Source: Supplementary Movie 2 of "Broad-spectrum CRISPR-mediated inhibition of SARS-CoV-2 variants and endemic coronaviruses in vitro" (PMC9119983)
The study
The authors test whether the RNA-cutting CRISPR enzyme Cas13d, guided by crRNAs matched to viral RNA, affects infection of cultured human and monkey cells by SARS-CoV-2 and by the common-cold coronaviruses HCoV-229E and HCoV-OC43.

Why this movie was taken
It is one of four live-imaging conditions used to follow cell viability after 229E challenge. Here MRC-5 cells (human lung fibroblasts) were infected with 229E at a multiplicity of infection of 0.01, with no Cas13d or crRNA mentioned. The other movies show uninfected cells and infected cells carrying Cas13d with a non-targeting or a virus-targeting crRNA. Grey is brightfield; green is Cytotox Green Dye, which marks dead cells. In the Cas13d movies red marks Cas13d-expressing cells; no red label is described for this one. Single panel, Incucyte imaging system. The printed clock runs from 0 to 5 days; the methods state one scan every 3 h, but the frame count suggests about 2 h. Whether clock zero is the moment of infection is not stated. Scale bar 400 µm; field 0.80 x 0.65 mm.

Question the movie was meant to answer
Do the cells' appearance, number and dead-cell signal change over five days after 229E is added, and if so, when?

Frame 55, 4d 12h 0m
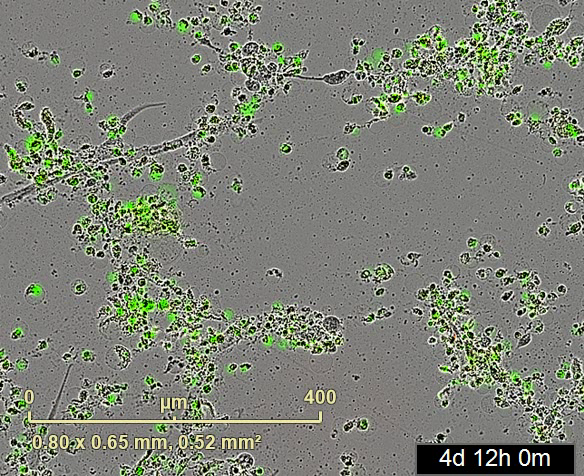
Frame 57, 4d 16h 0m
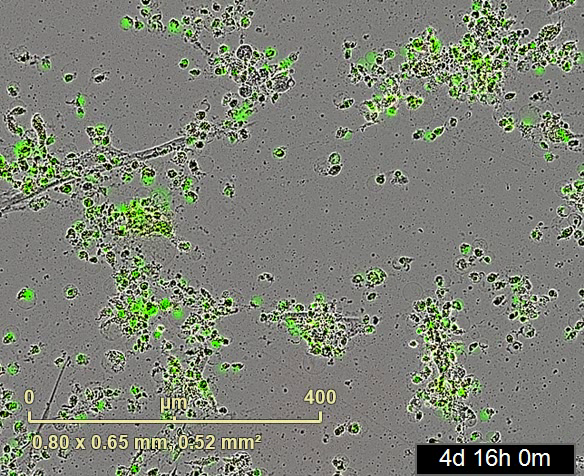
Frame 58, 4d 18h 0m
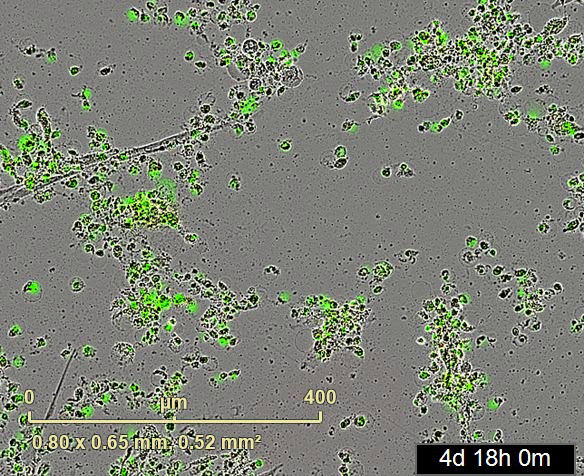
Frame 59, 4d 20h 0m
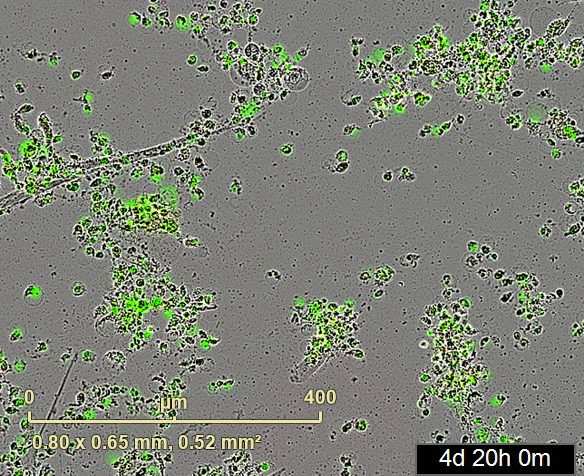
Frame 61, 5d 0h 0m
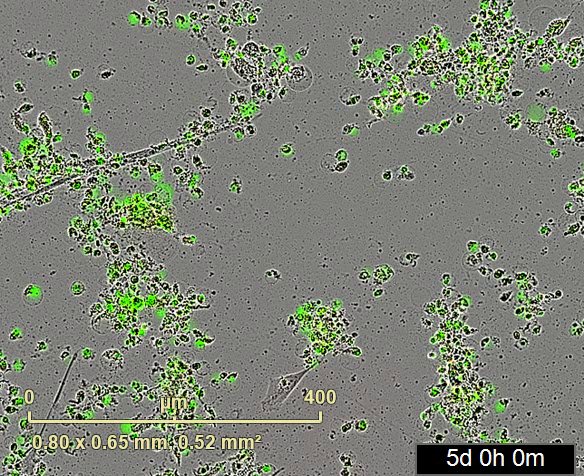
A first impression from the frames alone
A cell respreads from a clump of dead cells at five days. A thin film at 116 h becomes by 120 h a polarised cell with a lamella, central body and tapered rear, excluding dye, after the field has almost wholly collapsed. It shows working adhesion and probably actin assembly. It could be uninfected, resistant (for example low aminopeptidase N or interferon-primed), persistently infected, or shielded in the clump. If survivors like this regrow, they could seed a persistently infected or resistant culture.

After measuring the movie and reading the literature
A surviving fibroblast crawls from dead-cell clump
Five days after a common-cold coronavirus killed almost all the lung fibroblasts in view, one living-looking cell crawled out from one clump of dead cells, but a spread cell had already been attached to that clump a day earlier, so it is probably a late survivor on the move, and nothing shows that it was resistant.

What could not be tested comes first: no viral, receptor or interferon label was imaged and filming stops at 120 h, so resistance, persistent infection and regrowth are all open. What is seen is one cell, at 1 of 8 roughly segmented clumps.

By day 5 of 229E infection the field has collapsed into dye-positive clumps. In the last four distinct frames a thin sheet at the lower left of one clump becomes a cell with a broad front and tapering rear, its tip moving about 73 um in 6 h. It holds no more dye than bare substrate (0.02 against 1.41), while the clump beside it reads 40.6; the same measure finds a green smear at 49. Frame 62 is a copy of 61.

The word 'respreads' needs changing. A spread, dye-free cell was on this clump from about 94 h. It lengthened to 104 h, was drawn in at 106 h, appeared as a round body at 108 h and spread to the right at 110-112 h, before the cell at lower left emerged. The simplest reading is one survivor that turned around. The link across frame 58 is hidden, so this is inferred.

In the one other collapsed movie, a dye-free grey cell comes out from under one clump at a similar time. The uninfected and protected cultures do not collapse and give no test.

Several measurements go against a durable survivor. In Movie 3 a well-spread spindle at 102 h had rounded at 104 h and was debris by 118-120 h, and the spread cells at its upper clump at 94 h were no longer spread there by 106 h. The spindle's remains scored no green by my measure, where red interferes, so lack of dye is not proof of life; the movement is the better evidence. Green area is still rising, as is the paper's curve, so a tail of not-yet-dead cells is expected.

The paper says 'almost all' cells died, shows an elongated cell in the control-guide panel at day 5 and, in a separate 72 h assay, plots some live area in untreated infected wells; it does not describe motile survivors. The nearest paper opened, PMC11218498, still analysed MRC-5 cells at day 5 of 229E, with CD13-positive cells down to 55%. What is left as new is small: film of one late survivor moving. Longer filming with a viral stain would settle what it is.

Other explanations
1) A second cell buried in the clump spreads for the first time: about 25%; for: hidden at frame 58; against: a spread cell was on the clump at 57, so no second one is needed. 2) Passive sheet of matrix or dead membrane: about 3%; against: fan front, steady advance, tapered rear. 3) Infected but not yet lysed versus uninfected: cannot be separated without a viral label; together they take most of the weight. 4) Resistant (low aminopeptidase N, interferon-primed) or persistently infected: not excluded, not tested, about 5%; no division or regrowth seen. 5) Stage or focus drift: about 1%; shifts of a few px against 53 px. 6) Dye missed: about 4%. The measure sees dye elsewhere, but the broken spindle in Movie 3 reads only 0.79; red signal cancels green in this measure there and the box was hand-placed, yet it means lack of dye alone does not prove life. Movement carries that claim.

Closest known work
Nearest opened: PMC11218498: 229E in MRC-5, CPE by day 3; cells harvested at day 5 for flow cytometry, CD13-positive cells down from 99% (91% is also given) to 55%. Same virus and cells, cells still analysable at day 5; no live tracking of survivors. Left as new: only the filmed movement of one late survivor per collapsed field. PMC5519205 (opened): review of cells surviving cytopathic viruses; same idea, other viruses. PMC11898547 (opened): lineage-marked cells survive SARS-CoV-2 in mice; infection is proven there, not here. PMC6628096 (abstract only): few HEK293 cells survive Zika and regrow about two months later; other virus, regrowth shown. PMC11209299 and PMC8310316 (opened): 229E lytic death in other cells, and dye-based live plaque imaging; passages read do not describe survivors. Older 229E persistent lines are recalled from memory only; three related searches did not find them.

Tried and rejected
Whole-field frame differences show the copied last frame but are too coarse for one cell. Clump centroid wandered with stage shift, so no claim that the cell tows the clump. Texture-covered area stayed 0.59-0.72 through the collapse and cannot count survivors. A second debris patch gave r of about 0.1-0.3 in most frames and was dropped. Clump segmentation merged touching clumps, the largest 39,256 px, so denominators are rough. Green excess in Movie 3 is unreliable on red cells (spindle -20.8 at frame 52). No full census of survivors: debris hides outlines.

